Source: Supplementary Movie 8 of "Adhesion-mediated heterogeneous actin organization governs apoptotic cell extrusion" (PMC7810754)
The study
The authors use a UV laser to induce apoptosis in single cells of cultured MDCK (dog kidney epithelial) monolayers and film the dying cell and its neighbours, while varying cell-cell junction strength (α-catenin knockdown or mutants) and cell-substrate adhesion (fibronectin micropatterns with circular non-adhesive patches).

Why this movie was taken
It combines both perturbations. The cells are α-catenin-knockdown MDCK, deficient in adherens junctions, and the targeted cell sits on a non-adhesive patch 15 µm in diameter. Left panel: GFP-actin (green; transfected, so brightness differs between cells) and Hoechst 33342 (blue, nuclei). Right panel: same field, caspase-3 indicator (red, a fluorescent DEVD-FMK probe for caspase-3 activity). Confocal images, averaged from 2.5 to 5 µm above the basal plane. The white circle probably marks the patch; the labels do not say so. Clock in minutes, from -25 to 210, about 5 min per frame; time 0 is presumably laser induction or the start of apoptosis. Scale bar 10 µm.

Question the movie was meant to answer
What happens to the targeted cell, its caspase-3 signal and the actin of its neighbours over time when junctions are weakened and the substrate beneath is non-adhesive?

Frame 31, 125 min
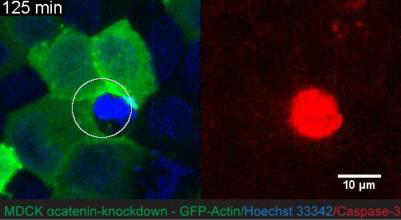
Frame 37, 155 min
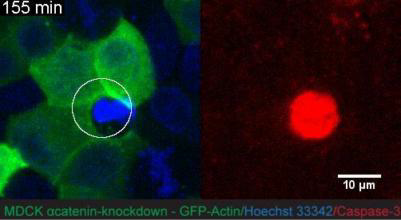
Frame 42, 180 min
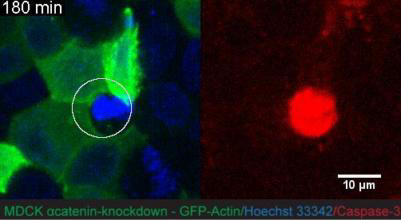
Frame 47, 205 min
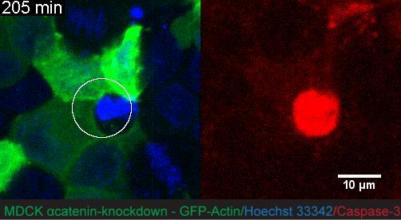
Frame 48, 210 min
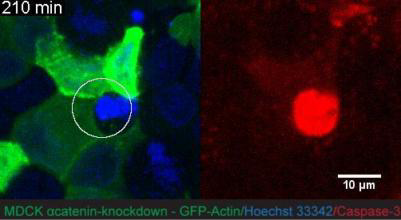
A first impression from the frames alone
Two bordering neighbours collapse in sequence and gain caspase-3 signal, as if death spreads from a retained corpse. Seen: one neighbour narrows and brightens abruptly at 175-180 min and fills with a faint caspase-3 haze; the cell next to it does the same at 200-210 min. A very bright GFP cell at the field's edge shows no comparable haze, so bleed-through is unlikely. The first to collapse had reached toward the spontaneously dying cell and also bordered the target; the second bordered the target and the first cell. Inference: contact with lysed, unextruded cells could stress or kill neighbours, in order of exposure. GFP-actin overexpression, Hoechst phototoxicity, stray UV or chance remain live alternatives, and only two cells are involved.

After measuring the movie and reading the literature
Two neighbours also sicken beside the trapped corpse
In one film, two of five measured cells bordering a laser-killed cell that could not be expelled abruptly brightened and picked up a weak signal from a cell-death dye 25 minutes apart; whether the corpse caused this is untested, and stalled divisions nearby make light and dye damage an equally ordinary suspect.

The cause of this event cannot be tested with the material available: there is no Hoechst-free, unirradiated or caspase-blocked control, and none of five other movies opened carries a caspase channel.

What is seen is real but small. After the targeted cell died and stayed in the sheet, two of five measured bordering cells changed suddenly. The right-hand one (C1) brightened and narrowed between 175 and 180 min; the left-hand one (C2) brightened between 200 and 205 min. Both gained a weak caspase-probe haze: red rose from 32 to 48-55 and from 32 to 58 while nearby background stayed at 31-33. GFP leakage predicts only 3-6 units, and a brighter edge cell stayed at background.

Two corrections follow. C2 did not collapse abruptly; its area held as it brightened. And in C1 green, red and blue rose together, so thickening could explain its haze, whereas in C2 red rose without blue. Neither nucleus fragmented. Dying is likely for C2, plausible for C1 and proven for neither.

Does death spread from the corpse? Three of five bordering regions stayed flat, so contact alone does not predict who responds. On the other side, none of three regions farther away gained haze, which leans towards contact but is far too few to count.

The field also looks stressed. An edge cell became caspase-positive before the target was clearly so, and both visible mitoses showed no anaphase for about 140 and 80 min, though their continuity is inferred. Hoechst was loaded at 1 ug/mL, about thirty times a level that slowed proliferation under continuous exposure, and strong light prolongs mitosis. Light and dye stress is therefore my leading explanation, at 45%. Against it, most cells under the same light survive, the brightest edge cell included, and alpha-catenin loss could itself slow mitosis.

Movie 4 shows bright GFP-actin cells brightening slowly, with no death marker; it does not count as a repeat.

The paper prints the changed neighbours in Fig. 7a at 225 min without comment and reports only failed extrusion. The nearest opened paper shows apoptosis-induced apoptosis in flies and mouse hair follicles; contact-spread ferroptosis is abolished by alpha-catenin knockdown. Only the setting, an unextruded corpse, would be new, and I give that reading 8%. The useful lesson is a caution about long Hoechst imaging of extrusion.

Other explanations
1. Damage spreading from the retained corpse or the earlier dying cell: about 20%. For: both responders border the corpse; C1 also reached toward the first dying cell; 0 of 3 farther regions gained haze. Against: 3 of 5 bordering regions stayed flat (red about 28-32), so exposure alone does not predict response; the delay is 85-115 min after the target lost its green signal; n = 2 cells.
2. Chance or background death in a transfected, alpha-catenin-deficient sheet, or crowding by the rounded mitotic cell pressing on both: about 22%. For: that cell abuts both from about 130 min; one unrelated cell died early. Against: no rate available.
3. Non-lethal contraction or thickening: about 11%, mainly C1, where all three channels rise together. Against: C2's red rises without blue or area change; the rounded top mitotic cell shows no visible haze (judged by eye).
4. Bleed-through, display scaling or focus: about 2%. Against: measured slopes, flat bright edge cell, flat background.

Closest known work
Nearest opened: PMC3779319, apoptotic cells induce apoptosis in other cells through Eiger/TNF and JNK in fly wing discs, with TNF in mouse hair follicles. Same: dying cells provoke further caspase-positive death. Differs: genetic proof, long range, many cells, no failed extrusion. Left as new if the corpse were the cause: only the setting, an unextruded corpse in a junction-deficient mammalian sheet, and that is untested.
PMC11947162 (opened): ferroptosis spreads by membrane contact; abolished by alpha-catenin knockdown. Same: light-triggered death reaching neighbours. Differs: other death mode, and the knockdown here should block that route.
PMC10620154 and PMC11468280 (opened): light-prolonged mitosis; Hoechst toxicity. Same as the leading explanation; they do not show neighbour death beside corpses.
Abstract only: PMC10588663 (apoptotic cells may drive death in regressing hair follicles), PMC11472926 (clustered apoptosis in fly epidermis), PMC10108703 (cascades of extrusion in EGFR-mutant fly embryos), checks.
My searches found no paper following death around a corpse retained by failed extrusion; they cover openly licensed papers only.

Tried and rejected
Bleed-through: rejected by slope and bright edge cell. Corpse glow: first core box in C1 was contaminated (red rose at about 95 min when the target rounded), so a 36 px radius was excluded. Whole-frame brightness jump: background flat. Lower-right mitotic-cell box was contaminated by the scale bar in red; not used. Thickness alone: not excluded for C1, disfavoured for C2. Order of exposure as predictor: failed, 3 of 5 bordering regions flat. Contact-spread ferroptosis: disfavoured. Repetition elsewhere: no caspase channel; Movie 4 brightening is too gradual to count.

